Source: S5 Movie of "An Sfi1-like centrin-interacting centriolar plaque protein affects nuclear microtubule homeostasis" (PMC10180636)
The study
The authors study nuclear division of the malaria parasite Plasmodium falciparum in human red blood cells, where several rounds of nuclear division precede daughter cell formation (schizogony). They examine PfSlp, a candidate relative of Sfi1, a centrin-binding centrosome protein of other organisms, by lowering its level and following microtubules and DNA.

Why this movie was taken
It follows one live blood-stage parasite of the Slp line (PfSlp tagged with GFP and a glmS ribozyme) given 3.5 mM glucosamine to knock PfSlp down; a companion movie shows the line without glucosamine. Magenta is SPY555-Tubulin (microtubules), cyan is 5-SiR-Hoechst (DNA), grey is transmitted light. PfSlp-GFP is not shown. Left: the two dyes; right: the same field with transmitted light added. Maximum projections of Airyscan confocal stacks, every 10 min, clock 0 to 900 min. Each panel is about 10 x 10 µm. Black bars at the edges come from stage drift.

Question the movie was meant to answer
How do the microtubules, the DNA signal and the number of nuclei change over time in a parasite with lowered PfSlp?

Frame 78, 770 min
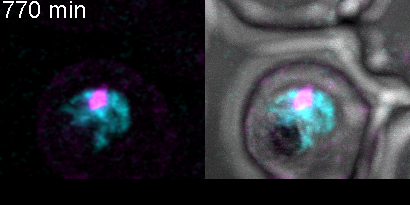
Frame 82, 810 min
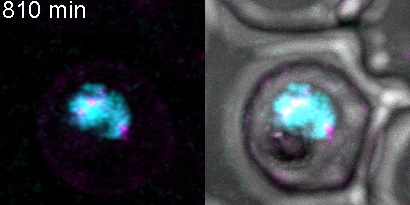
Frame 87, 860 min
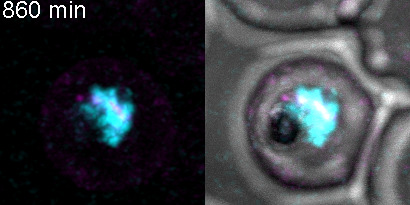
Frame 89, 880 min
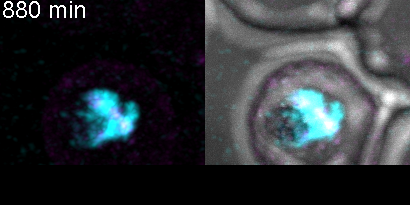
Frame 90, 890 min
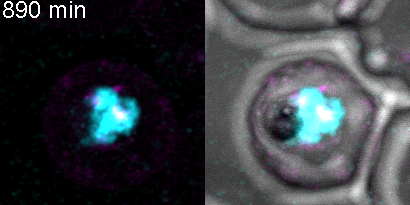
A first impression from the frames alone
A nearly separated DNA lobe with its own tubulin spot is rejoined within one interval. Seen: the dense focus opens at 790-800 min. A spot sits at the far DNA edge at 810 min, and at 820 min it lies in a lobe joined only by a thin bridge. By 830 min the DNA is broadly connected again. Known: normal nuclear division keeps the envelope intact until the nucleus splits. Inference: poles may have parted late and the lobe then recoiled, which would imply a continuous envelope, linked chromatin or an unstable midzone. Two nuclei falling against each other, or a lobe rotating in projection, would look similar. Failure to hold poles apart is a different defect from failure to separate them.

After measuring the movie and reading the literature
DNA lobe pinches out, then draws back
In one malaria parasite with lowered PfSlp, part of the DNA bulged out with its own microtubule spot and seemed to draw back over about 20 minutes, which may be one of the stretch-and-shrink spindle attempts the authors describe, but an untreated parasite shows a similar drawing together after its first division.

Start with what cannot be settled. This is one event in the only knockdown movie with DNA dye. Telling one nucleus from two needs an envelope marker, and telling retreat from rotation needs the 3D stack; neither is available. The one control test that could be run went against a special meaning.

What is seen: after a long arrest with one compact, bright microtubule focus, the parasite opens its spindle. The focus loosens at 790 min, and by 800 min a second spot is resolved. The spot lies 2.15 um from the main array at 820 min, then 1.81 and 1.46 um, while it fades from 194 to 97. DNA surrounds it at 820, and a notch parts that lobe from the main mass.

Two of the reader's claims are too strong. 'Nearly separated': the bridge is 0.63 of the lobe's own brightness, and ordinary lobing at 710 and 720 min reaches the same depth. 'Within one interval': the lobe is still distinct at 830 and blends in at 840. The lobe carries roughly a fifth of projected DNA signal (approximate), so it does not look like an equal daughter.

In untreated S4, two DNA masses with tubulin foci 4.16 um apart at 230 min become one projected mass, foci 0.59 um apart, at 270; two parallel masses reappear at 330-340. In untreated S1 two foci also approach, from 3.01 to 1.69 um. So both untreated movies that could be scored show drawing together. Apparent rejoining cannot by itself show a shared envelope, linked chromatin or a weak midzone.

An incomplete division in S5 is favoured, at about 45%, because no DNA-free gap appears and faint tubulin lies between array and lobe at 820. Against it, the axis and pigment body shift in the same frames and the trail is gone at 830; the whole array is extended again, 3.00 um, at 900 min; and the S3 knockdown frames viewed closely show no obvious contraction.

The source paper reports several short spindle extensions and contractions in failing knockdown cells, defines failure as attempts without severing, and declines to comment on the envelope. Fig 4 shows tubulin stills and averaged counts, not this DNA event. Incompletely divided nuclei with chromatin bridges are known after MCMBP knockdown. What remains new is one unreplicated view of DNA going out and apparently back; its cause is untested.

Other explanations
1. Two already separate nuclei that come together or overlap in projection (about 30%). FOR: in untreated S4, DNA is two masses with tubulin foci 4.16 um apart at 230 min, 2.39 um at 260 and 0.59 um at 270; DNA is a single mass at 270-300, and two parallel masses are visible from 330-340. In S1 two foci go from 3.01 um at 310 to 1.69 um at 410 min. AGAINST: no DNA-free gap is seen in S5 at 10 min sampling, and the lobe holds about a fifth of the signal, not a half.
2. A lobe rotating in projection without real retreat (about 22%). FOR: axis and pigment body move in the same frames; equal DNA notches occur at 710-720 min. AGAINST: it does not explain why the focus opens and sheds a spot just then, nor why the spot fades.
3. Noise, drift, black bars or display scaling (about 3%): the spot is far above background in five successive frames.

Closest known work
Nearest, opened: PMC10180636 (source, passages): same line and treatment; spindle extensions and contractions with failed division in tubulin movies. Left as new: only that a DNA lobe appears to go out and back with a spot, once.
PMC8620465 (opened, passages): MCMBP knockdown, expansion microscopy with envelope stain; chromatin bridges, uneven segregation, several microtubule structures in one envelope after failed fission. Same kind of outcome; other gene, fixed cells, so no return could be seen.
PMC8473725 (opened, passages): live SPY555-tubulin with centrin, normal extension; no failed return in the passages read.
PMC9980825 (opened, passages): review; nuclei can lie under 100 nm apart, so merged DNA in light microscopy is expected.
PMC11237077 (opened, passages): kinetochore loss, impaired karyokinesis and oversized nuclei.
PMC9018073 (abstract only, not opened): spindle collapse in fission yeast anaphase B; an analogy only.

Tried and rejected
Threshold component counts: the lobe separates only above 110-130 and is also separate at 150 in the 830 min frame, so 'one interval' was dropped. Saddle depth as proof of constriction: rejected, 710 and 720 min give equal values without an event; the same measure does find clear splits in S4 (0.22 at 440 min). Outline solidity: rejected, 0.84 at 820 is within the 0.83-0.92 of 690-780 min. Total array extent as a contraction measure: falls after 820 but is 3.00 um again at 900, against a lasting contraction. Automatic spot tracking in S2 and S3: rejected as noise dominated. S3, 600-730 min: rod lengthens with no obvious contraction. S2, 460-570 min: spindle opens and parts; approach not scored.

